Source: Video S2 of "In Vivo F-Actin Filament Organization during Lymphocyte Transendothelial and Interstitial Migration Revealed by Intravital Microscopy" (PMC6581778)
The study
The authors set up high-resolution confocal imaging in the inguinal lymph node of living mice to film lymphocytes and their F-actin in and around high endothelial venules (HEVs), the specialised blood vessels of the lymph node.

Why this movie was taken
It is a control with dye-labelled cells, made before the experiments with LifeAct-GFP lymphocytes. The host is a resting (non-inflamed) wild-type mouse. Indigo: Alexa Fluor 647 anti-PECAM-1 antibody, injected intravenously, marking endothelial cells and especially their junctions, so it outlines the vessels. Magenta: splenic lymphocytes from a wild-type donor mouse, labelled with CellTracker Orange and injected intravenously. No actin marker is shown. The field contains an HEV segment of branching orders III and IV. Single panel, apparently a Z-projection; one frame per 30 s for about 60 min. Filming began about 30 min after cell injection; the printed clock (h:min:s) counts imaging time. Scale bar 60 µm.

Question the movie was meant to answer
Where are the transferred lymphocytes relative to the PECAM-1-outlined vessels, and how do their number, position and movement change, if at all, over the hour?

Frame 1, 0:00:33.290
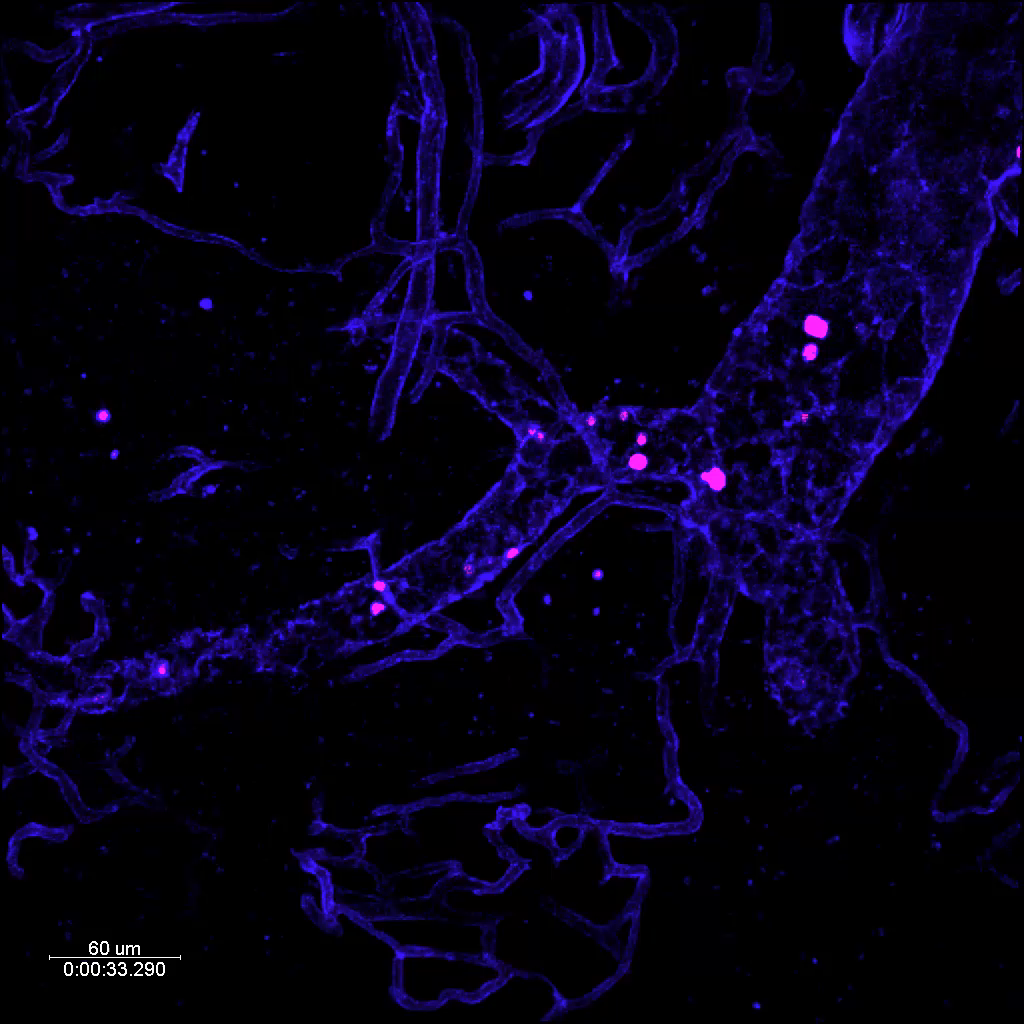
The lymph node is recruiting lymphocytes from blood through its high endothelial venules. Capillaries, the thin PECAM-1-lined tubes and loops here, feed branches that converge on a wide venule, presumably the order III segment, still upstream of the large vein that collects the node's blood. From other work, naive lymphocytes roll on HEV endothelium via L-selectin and peripheral node addressin, are activated by CCL21 through CCR7, arrest through LFA-1 on ICAM-1, crawl, and cross the wall into the parenchyma, often pausing in endothelial pockets or around the vessel [PMC8487881]. The experiment asks how dye-labelled cells progress along this route in a resting node.

About 30 min after transfer, recruitment is already under way. Most of the roughly fifteen labelled objects overlie the wide venule and its side branches, whose walls show a mesh of PECAM-1, while the capillaries are almost empty, consistent with selective capture in HEVs. Their compact shapes suggest arrested or slow cells, since cells in fast flow would be poorly captured at 30 s per frame. The largest are about 10 µm across, lymphocyte-sized or touching pairs; the smaller, dimmer spots may be weakly labelled cells or fragments. A few spots lie outside the vessels, possibly cells that have already exited, though they also carry antibody signal and could be debris-laden phagocytes. The projection cannot separate lumen, wall and perivascular space.

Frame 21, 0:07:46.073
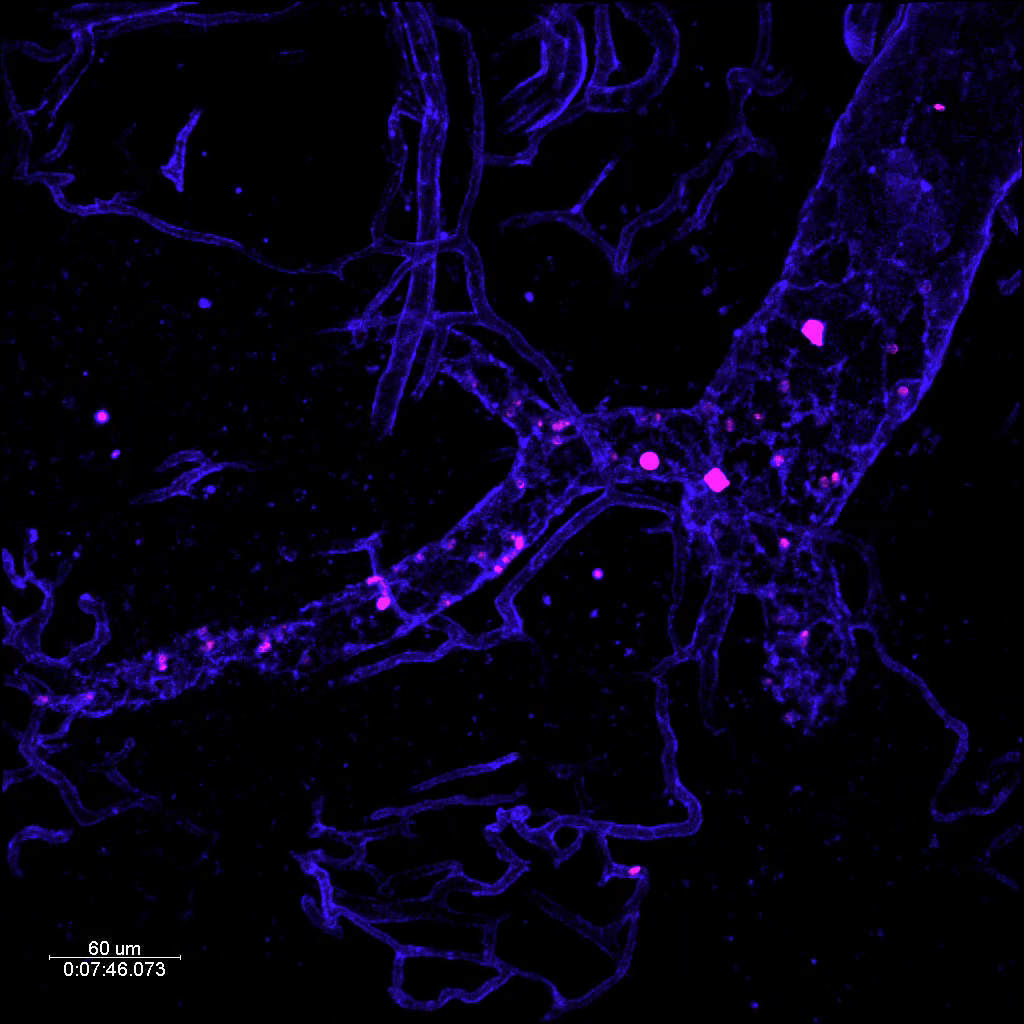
The HEV is capturing lymphocytes faster than it releases them, so labelled objects over the PECAM-1-lined venule and its branches have more than doubled, mostly as small, dim cells, several of which stay at the same site for minutes. Bright round cells mostly pass. Strings of them in the wide venule at 2:13 and 5:32 are gone 33 s later and may be a few rolling cells, each caught repeatedly as the Z-stack was scanned. One bright cell can probably be followed along the long side branch from 2:46 to 4:26, advancing roughly 15 to 30 µm per frame toward the wide venule. That is below 1 µm/s, which fits slow rolling and indicates flow toward that venule.

Three large cells behave differently. The two at the junction and in the wide venule shift only a few micrometres over seven minutes, so they look firmly arrested, presumably through LFA-1; one has changed from rounded to angular. The third, in the short connecting branch, stays round but creeps about 5 µm toward the venule, so its adhesion yields slowly. A smaller bright cell holds where a capillary meets the long side branch. A short streak in the wide venule and a lone cell in a capillary are probably cells in transit.

The spots outside the vessels have not moved, which favours stationary phagocytes or debris over recently exited, migrating lymphocytes. No exit from the venule is evident yet.

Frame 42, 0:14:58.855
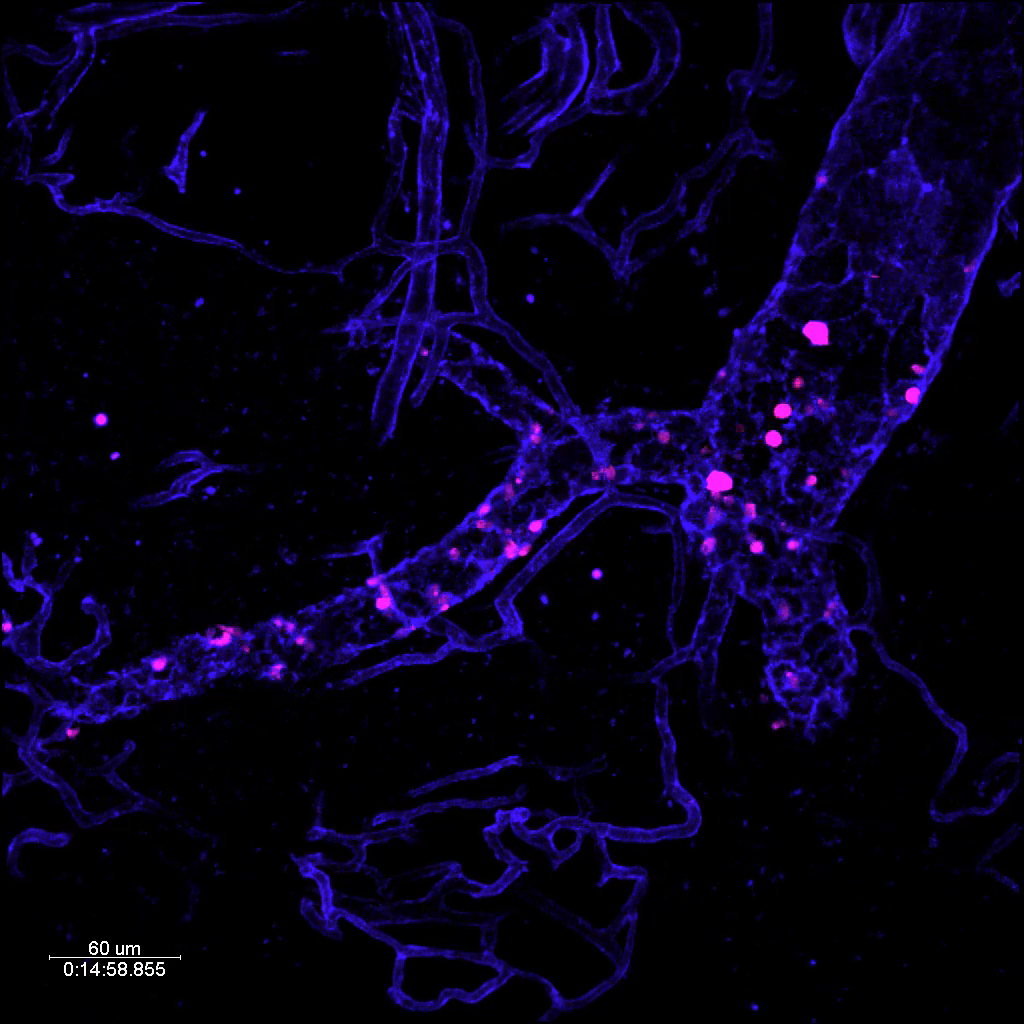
The HEV keeps accumulating lymphocytes, and arrest on its wall now looks reversible. The large round cell in the connecting branch creeps on toward the wide venule, about 10 µm since filming began, until 11:39, and is gone at 12:12. It probably detached, although a move out of the imaged depth cannot be excluded; a file of bright round cells lies in the wide venule at 12:12 and could be that cell rolling away. The other two large cells have still shifted only a micrometre or two.

Two bright cells lie beside the junction cell at 13:52 and are gone 33 s later, so they were probably passing. By contrast, a bright cell on the wide venule's wall at 13:52 shifts less than a micrometre by 14:58 and looks newly arrested. This suggests continuing capture and release, but 30 s sampling leaves identities uncertain. The lone capillary cell was gone by the next frame, supporting transit.

A dim spot has sat just beyond the tip of the lower branch since about 11:39. It could be an early exit, or a cell in a stretch of vessel leaving the imaged depth. The PECAM-1 network keeps its overall pattern throughout.

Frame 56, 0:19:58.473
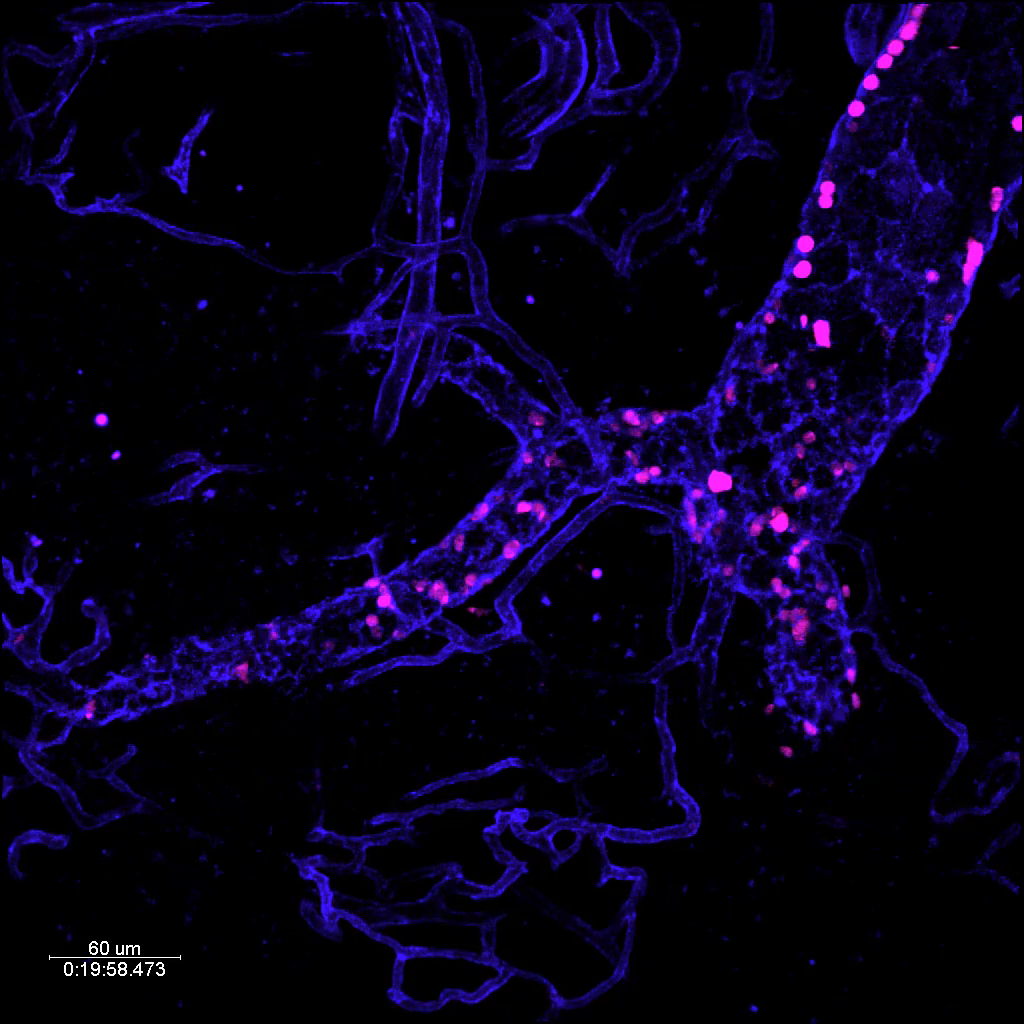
The HEV is holding more lymphocytes, while others roll past without stopping. Dim, irregular cells now crowd the junction and the smaller branches, especially the lower one, whereas the far end of the long side branch has lost several. The upper wide venule mainly carries transient cells: round cells line one wall and the far side branch at 18:18, are mostly gone by 19:25, and new files line both walls at 19:58. Their regular spacing of about 8 to 14 µm suggests a few rolling cells, each caught repeatedly as the Z-stack was scanned, though a train of separate cells is possible.

One cell on that venule's wall is an exception. In place since 13:52, it creeps only about 10 µm downstream by 18:51, then jumps about 17 µm in the next frame and has left its site by 19:58. Its adhesion lasted about five minutes before it yielded, probably to flow.

One of the two long-arrested cells notches at 19:25, then narrows, with a small fragment alongside; it may be starting to crawl, or a touching pair may be separating. The junction cell stays put.

Several cells now lie at or just beyond the lower branch's PECAM-1 outline, making early exit more plausible but unproven in projection.

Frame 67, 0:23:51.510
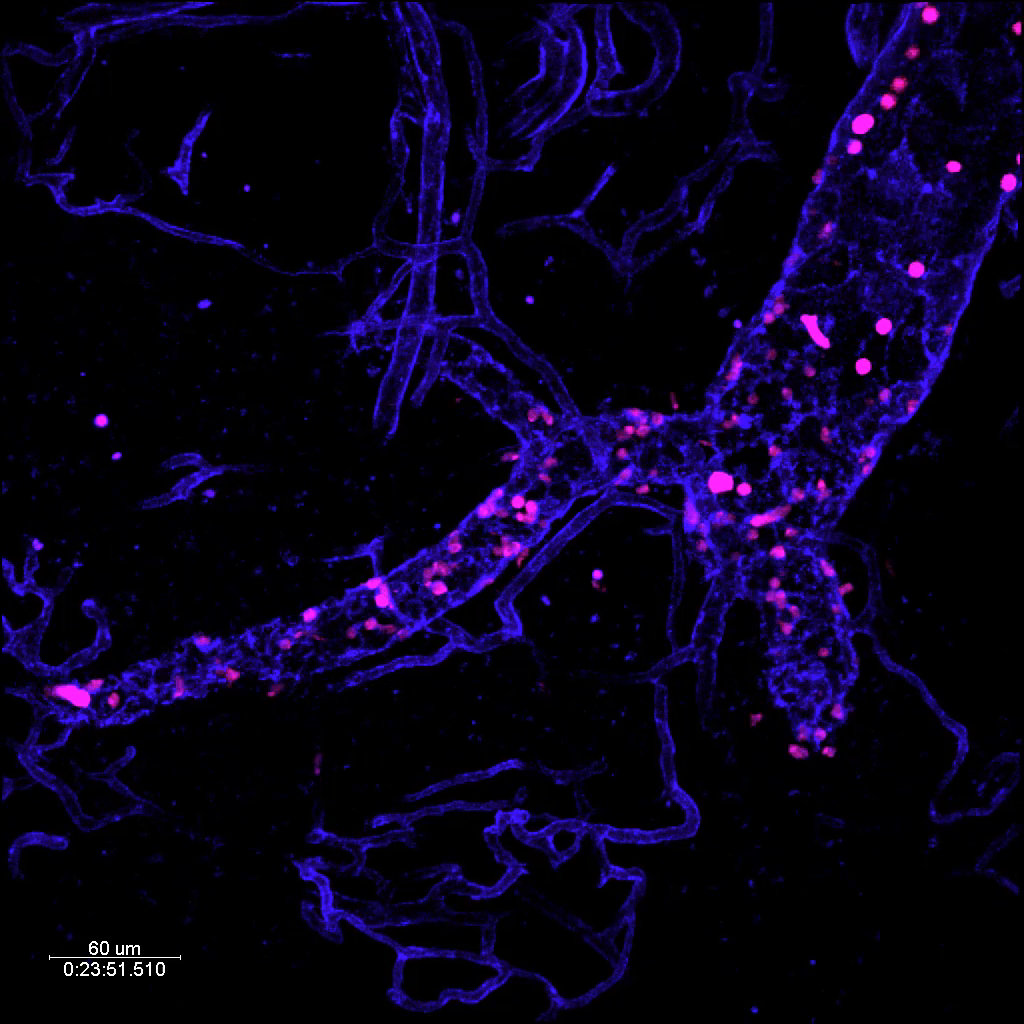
The HEV continues to sort lymphocytes: most bright arrivals roll through, while dimmer, irregular cells accumulate along the junction and long side branch. The files on the wide venule's walls at 19:58 are gone 33 s later. A new, evenly spaced file crosses near the junction at 21:05 and clears by 21:38; more round cells appear at 22:11 and 23:51. This fits repeated rolling, though these may still be single cells caught more than once.

The narrowed, long-arrested cell is changing shape while staying anchored. The fragment beside it merges with it by about 22:11, and it then becomes triangular and finally a curved rod about 18 µm long. It is probably polarising and probing the wall, although a touching pair remains possible. The junction cell stays fixed.

A large, elongated object newly occupies the far end of the side branch, perhaps a cell or cluster lodging where capillaries join. Dim cells now edge the lower branch's tip and lie just outside it, strengthening the case for exit without proving it.

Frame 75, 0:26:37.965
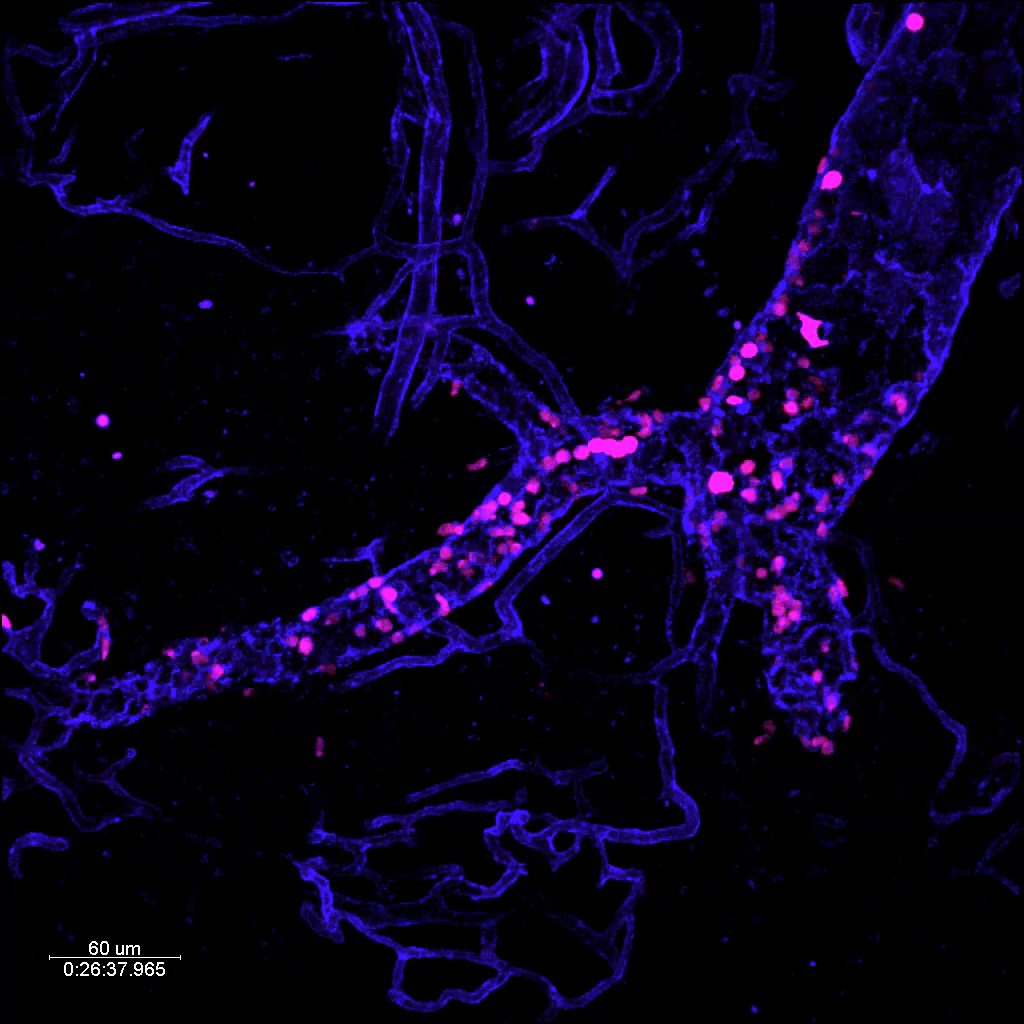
The HEV is still passing most arrivals along its wall, but it now seems to convert one into an adherent cell. A bright cell on the upper wall of the wide venule, absent at 23:51, shifts no more than about 5 µm from 24:58 to 26:37, while files of round cells appear around it or on the opposite wall and clear within 33 s. This suggests integrin-dependent arrest, though too brief to call stable. At 26:37 a closely spaced file fills the mouth of the long side branch, probably slow rolling toward the venule.

The elongated object at the side branch's far end was gone by 24:58, so it was a passing cell or cluster rather than a lodged one.

The long-anchored rod becomes broader, notched and pointed without leaving its site, which fits probing by protrusions. The junction cell is unchanged.

Dim, irregular cells without obvious antibody signal now lie outside several vessel walls, and some seem to have moved several micrometres. Unlike the static spots, they look like lymphocytes that have exited, although no crossing is resolved.

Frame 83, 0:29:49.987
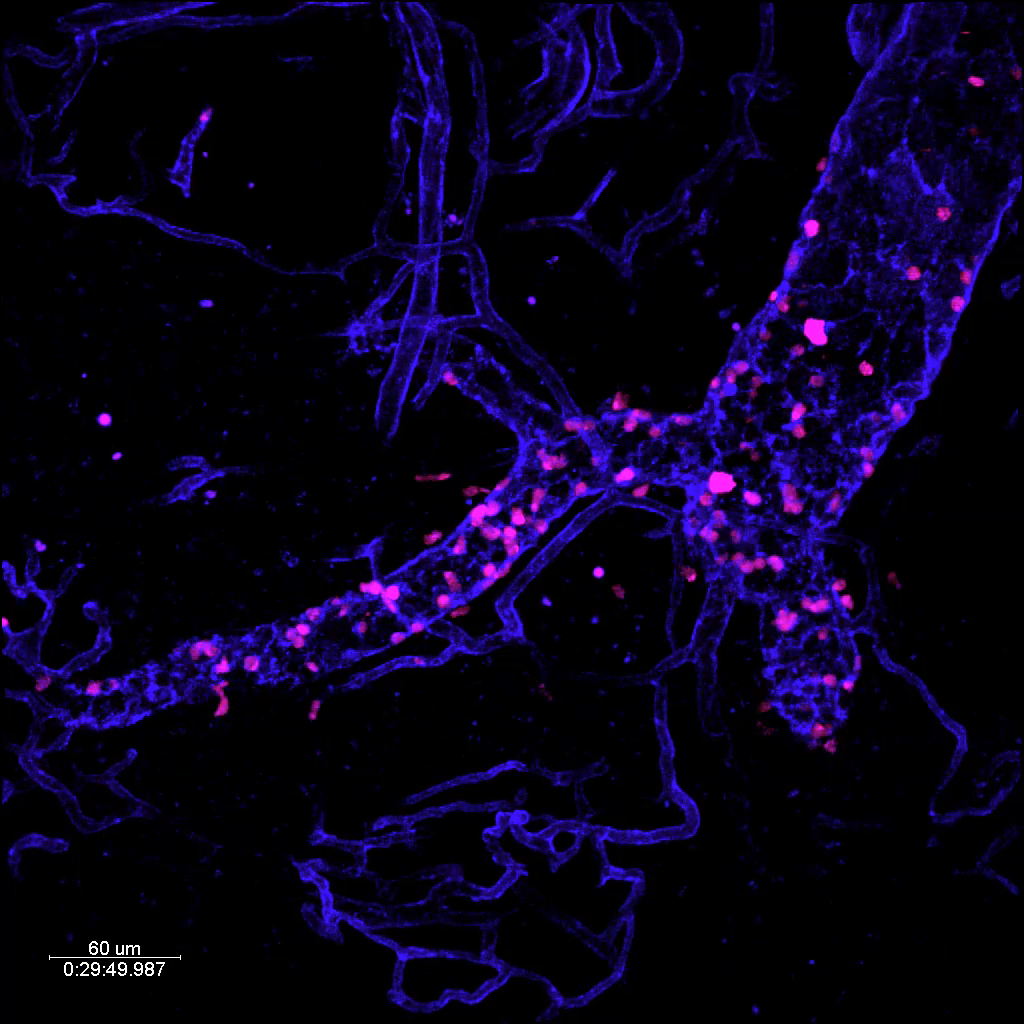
Lymphocytes that have left the HEV now appear to be migrating in the parenchyma. One cell just outside the long side branch stretches to about 15 µm and moves roughly 20 µm away from the PECAM-1-lined wall, at about 6 µm/min overall and 8 µm/min after 28:30. This fits active amoeboid crawling and argues against debris; in other imaging, T cells in node parenchyma average about 9 µm/min [PMC9715433]. Another outside cell moves about 17 µm toward the branch over the interval, so not every cell heads outward. By 28:30 a curved cell lies against the outer wall near the branch's far end; it may have just crossed, though the crossing itself is unresolved.

Inside, rolling traffic continues. The file at the branch mouth is gone by 27:11, when a widely spaced file crosses the wide venule; its gaps widen downstream from about 13 to 25 µm, as expected if one rolling cell speeds up. Another file at the branch mouth at 28:30 clears by 29:10. The bright cell on the upper wall that I suggested was becoming adherent is also gone by 27:11, so its arrest was transient. The long-anchored cell retracts its points and becomes compact without leaving its site, while the junction cell stays fixed.

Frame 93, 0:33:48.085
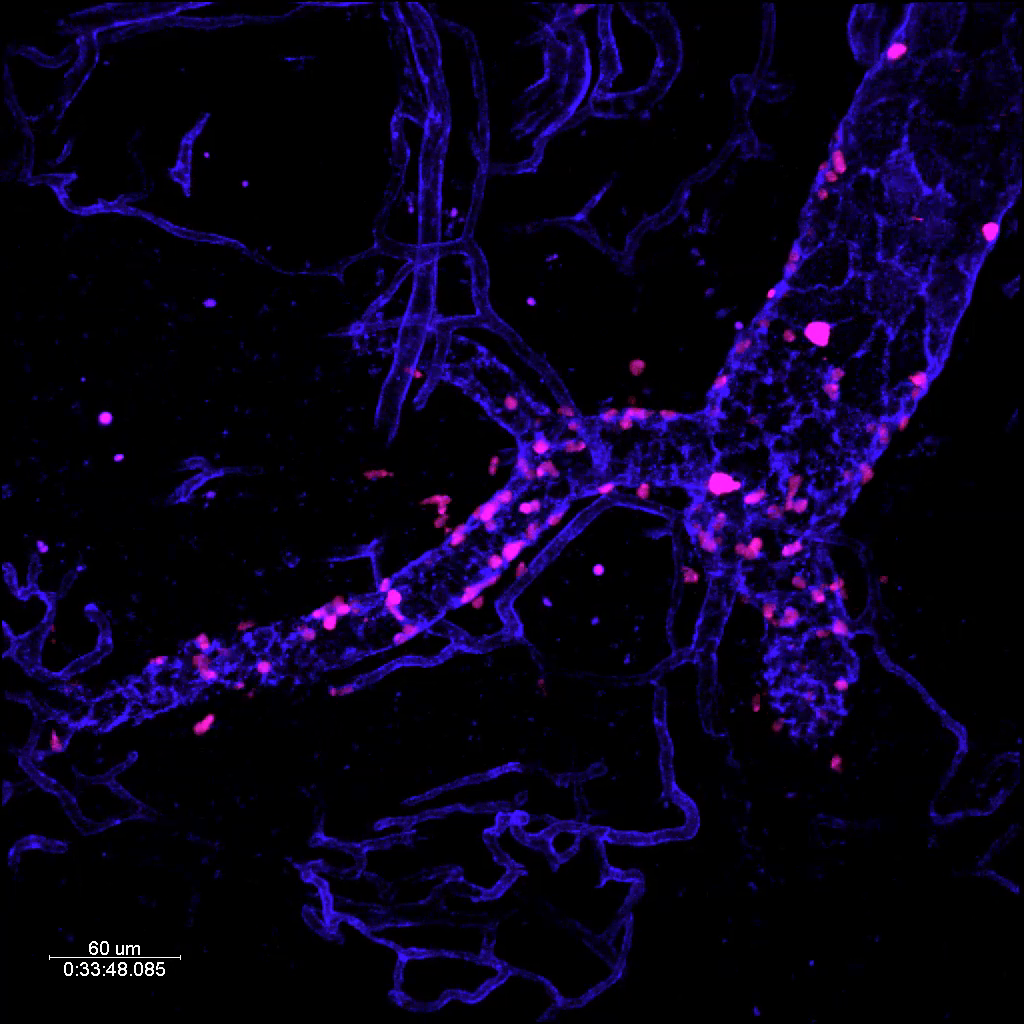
Lymphocytes are now leaving the outside of the HEV wall at several sites, so the balance is shifting from capture toward exit: the number of labelled cells over the vessels has stopped rising since about 27 min, while the number outside keeps growing. One cell at the outer edge of the short connecting branch at 29:49 pulls about 15 to 18 µm clear of the PECAM-1 outline, mostly by 31:09, then nearly stops. The curved cell near the long branch's far end also separates from the wall, but slowly, shifting about 13 µm in four minutes. Another moves about 10 µm beyond the lower branch's tip, where few cells remain. The elongated migrant travels about 25 µm farther out, mostly at first, then slows. This stop-and-go motion is known for lymphocytes in the node; the crossing itself remains unresolved.

Rolling files still pass within one scan interval. Two bright cells on the upper venule's walls, however, hold from about 31:49 with only small shifts. One may have been followed slowing along the wall from 29:49, suggesting rolling giving way to arrest. The two long-arrested cells stay anchored, the junction cell now less rounded.

